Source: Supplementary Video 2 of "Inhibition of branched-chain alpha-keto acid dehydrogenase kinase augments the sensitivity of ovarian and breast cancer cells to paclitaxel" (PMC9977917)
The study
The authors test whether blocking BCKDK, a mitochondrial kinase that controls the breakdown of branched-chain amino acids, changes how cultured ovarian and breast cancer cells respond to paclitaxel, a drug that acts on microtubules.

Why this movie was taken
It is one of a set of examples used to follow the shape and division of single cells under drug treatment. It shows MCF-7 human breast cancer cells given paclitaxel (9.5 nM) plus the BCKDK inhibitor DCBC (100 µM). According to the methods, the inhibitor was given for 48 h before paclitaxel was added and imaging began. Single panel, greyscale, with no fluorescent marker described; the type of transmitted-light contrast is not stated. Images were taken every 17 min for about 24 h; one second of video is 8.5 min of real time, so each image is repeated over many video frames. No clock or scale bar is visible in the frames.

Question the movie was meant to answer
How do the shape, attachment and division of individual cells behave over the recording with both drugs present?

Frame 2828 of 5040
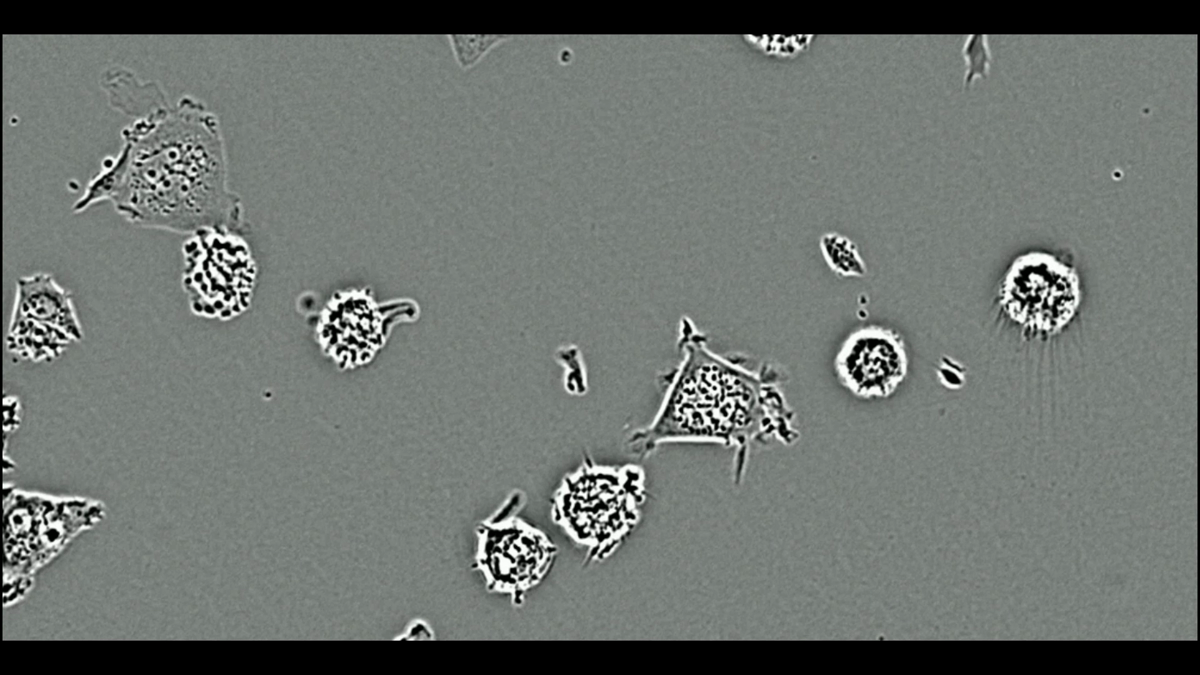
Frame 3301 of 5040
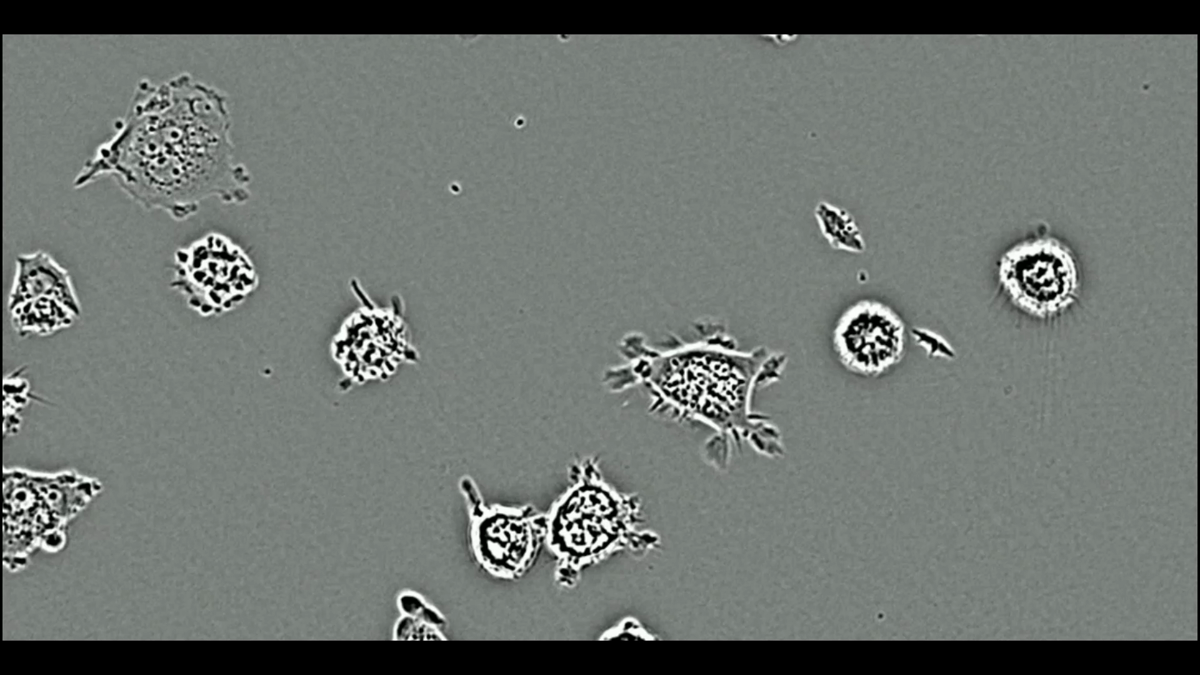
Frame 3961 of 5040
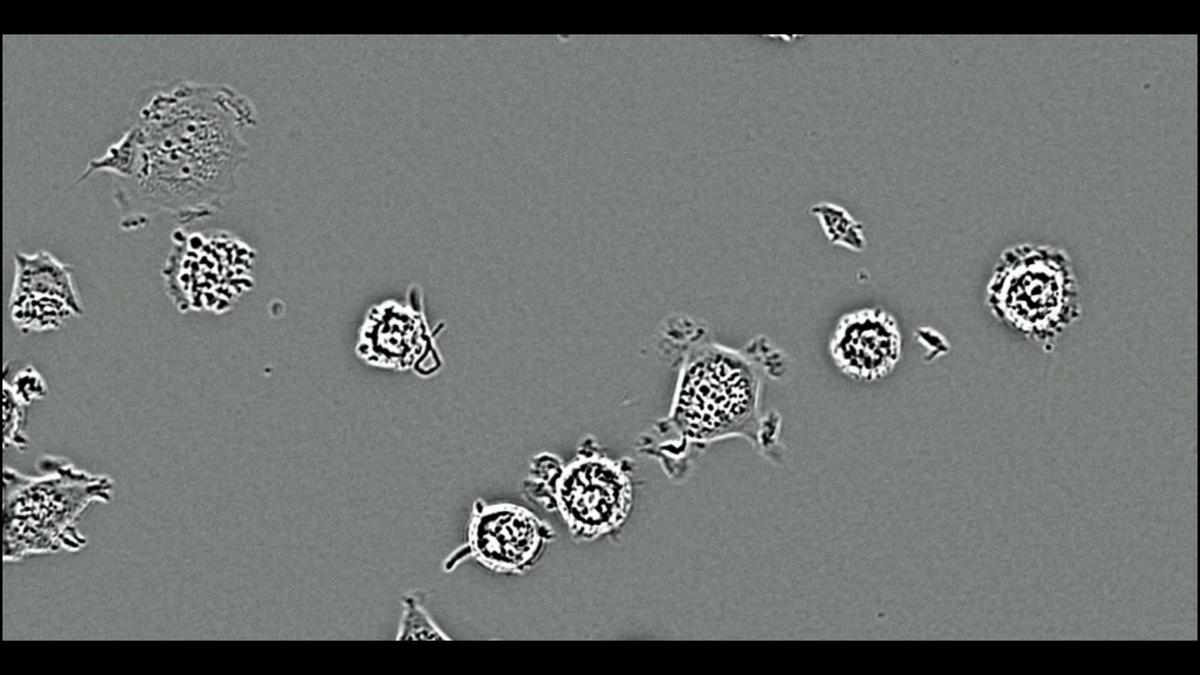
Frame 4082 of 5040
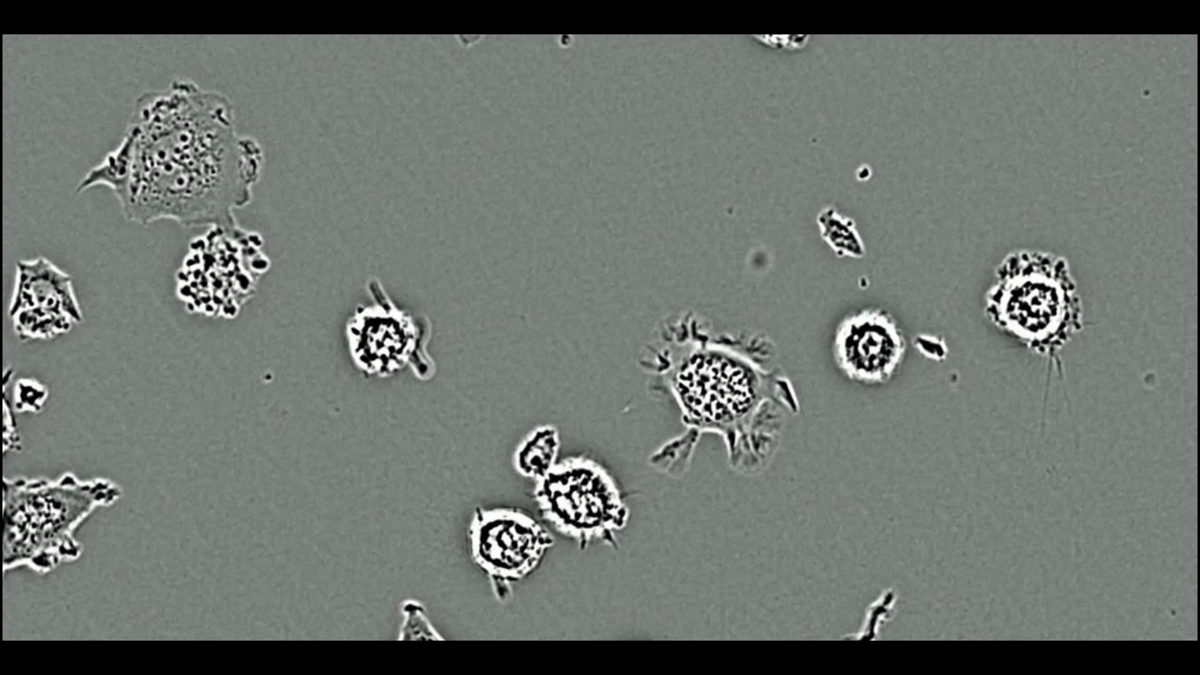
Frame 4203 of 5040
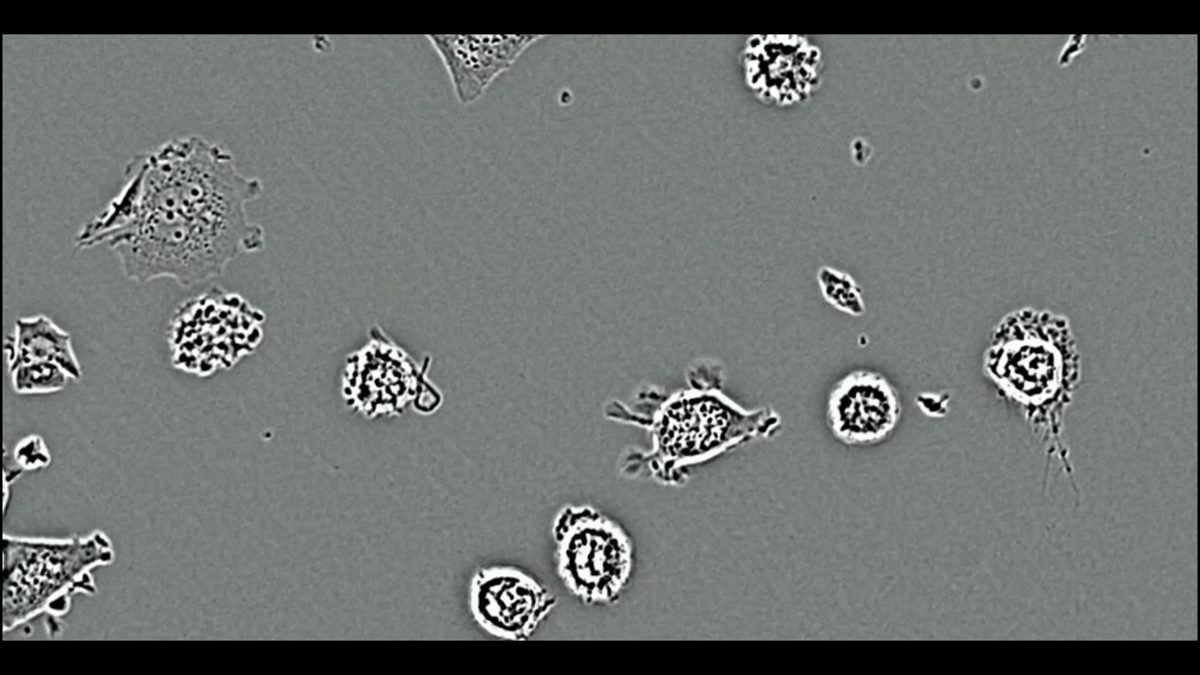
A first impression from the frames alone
The undivided cell twice pinches out an unequal satellite and takes it back, several hours apart. Seen: at 3133 and again at 4082 part of the ragged, blebbed body stands out as a smaller lobe, while the main body looks smoother and brighter than it did between these events. The lobe is back on or within the main body by 3275 and 4203. The two episodes are about 4.5 h apart. Inference: this could be repeated abortive, misplaced cleavage, or a cortical instability in which contraction squeezes cytoplasm into a weak patch and then relaxes. The smoothing of the main body during lobing suggests that many small blebs merge into one large one, which favours a pressure-driven cortical instability. A second furrow attempt so late would be unusual.

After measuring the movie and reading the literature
Drug-arrested cell twice extends and retracts a lobe
One cancer cell that had been stuck in division under paclitaxel and a BCKDK inhibitor pushed out a small lobe and took it back, then 4.5 hours later did so again more briefly, which may be a weak form of the aborted division the authors already describe followed by a large reversible bleb.

The decisive tests cannot be run here: chromatin in the lobe, a furrow marker, a myosin or ROCK block, and sampling faster than 17 min. What follows separates what is seen in one cell from what I infer.

The cell is the one the authors follow. Their arrow marks it at the start and when it rounds at about 5.1 h, and was found at neither lobe. It holds as a smooth sphere until 11.6 h and then becomes blebby and mottled, which I infer is the end of arrest.

Two lobes are seen in this 1 cell. The first stands out from 14.4 h, spiky and linked by a beaded bridge, moves back against the body and is gone by 15.6 h. The second grows from several blebs, is pinched in 1 of 84 images at 19.0 h, and dwindles by 20.1 h. Each is about a quarter of the body in area (0.27; 0.26), though another mask gave 0.17 for the first. They are 4.5 h apart but unequal in duration. Between them the cell spreads and re-rounds, which the first reader missed.

The first reader favoured a pressure-driven lobe because the body smooths. That is visible for the first lobe, but the body was already smooth 1.4 h before the second. A smoothness index was lower at both lobes, not higher, and is confounded by neighbours. Body area fell as the first lobe formed but not as the second did.

In the authors' own example of reversed cytokinesis, 1 arrowed cell breaks into several unequal lobes and returns to one blebby cell. In 1 paclitaxel-only cell the same happens, and Fig 5a has a small bar for that treatment. The first lobe resembles these in miniature, so I read it as a weak abortive division at 45%, and the second as a large bleb at 70%. Against this, the first lobe is late, smaller and without an equatorial furrow. A mechanical origin for both is equally likely at about 35%. A touching cell is not fully excluded for the first lobe.

The paper describes and plots aborted division but lists this movie under rounded cells, and no bar I could read in S13 has matching times. Ectopic furrows and coalescence after disturbed exit are known, as is furrow regression under Aurora B inhibition. What remains new is a second, one-image episode in one cell, with none noticed in 5 other movies. That is a modest case of known behaviour.

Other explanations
(1) Both lobes are cortical instability without division machinery, the first reader's preference: about 35%. For: 2.3 h of blebbing beforehand, other small lobes and rods on the same cell, area ratio about 0.26 both times, same side; core shrinks at lobe 1. Against: lobe 1 has spikes and a beaded bridge, unlike a simple bleb; the smoothing link fails for lobe 2, where the body was smooth 1.4 h earlier, and its body did not shrink (projected area only).
(2) Both are furrow attempts: about 10%. For: necks in 51-52 and 67. Against: lobe 2 comes 7 h after loss of the smooth sphere, is pinched in one image, and no equatorial furrow is seen.
(3) A separate cell or debris: about 10% for lobe 1, 5% for lobe 2. For: bridges to neighbours in images 49-51 and a 17 min gap in which it appears. Against: no free body of that size near it in 48-50; absorbed without remainder by 55; lobe 2 grows from blebs already on the cell.
(4) Dying cell: about 5%. It does not fragment by 23.5 h; viability is unmeasured.
(5) Stage drift or repeated frames: excluded; drift is whole-field and almost purely vertical, each lobe is local.

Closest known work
Nearest opened: PMC9977917 (source; keyword passages, Figs 5, 6, S11, S13): same line and drugs, reversed cytokinesis scored once per cell. Left as new: only a second, brief lobe 4.5 h later, in 1 cell. PMC4444126 (opened by passages): TTFields make mitotic HeLa cells bleb at metaphase exit, with ectopic furrows, regression and coalescence into one binucleate cell; same kind of event, different trigger; no two episodes hours apart in the passages read. PMC8197973 (opened by passages): OSI-906 plus Aurora B inhibitor gives slippage (47.5%) and furrow regression (12.5%); no repeated satellite in the passages read. PMC6721694 (opened by passages): slippage, cytokinesis failure and fusion in heated MCF-7. PMC4868679 (opened by passages): taxol slippage; nothing on blebs returned. PMC4632591, PMC7817837, PMC4328143 (search abstracts only): bleb growth and retraction, stable blebs; same mechanical class, not after mitotic arrest.

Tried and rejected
Whole-series segmentation: merges with the touching lower cell, so only image 51 and hand-seeded images are used for ratios. Ring index for smoothness: went against the claim at both lobes but is confounded, inconclusive. Control track of the right-hand round cell: lost after two images; by eye that cell makes no comparable satellite in the even images 42-82. First seeded watershed: flooded the frame, discarded. Drift or duplicate frames: rejected. Smoothing as evidence for pressure-driven lobing: rejected, because smoothness precedes lobe 2. Eight literature searches found no paper on repeated satellites after paclitaxel slippage, weak evidence of absence.

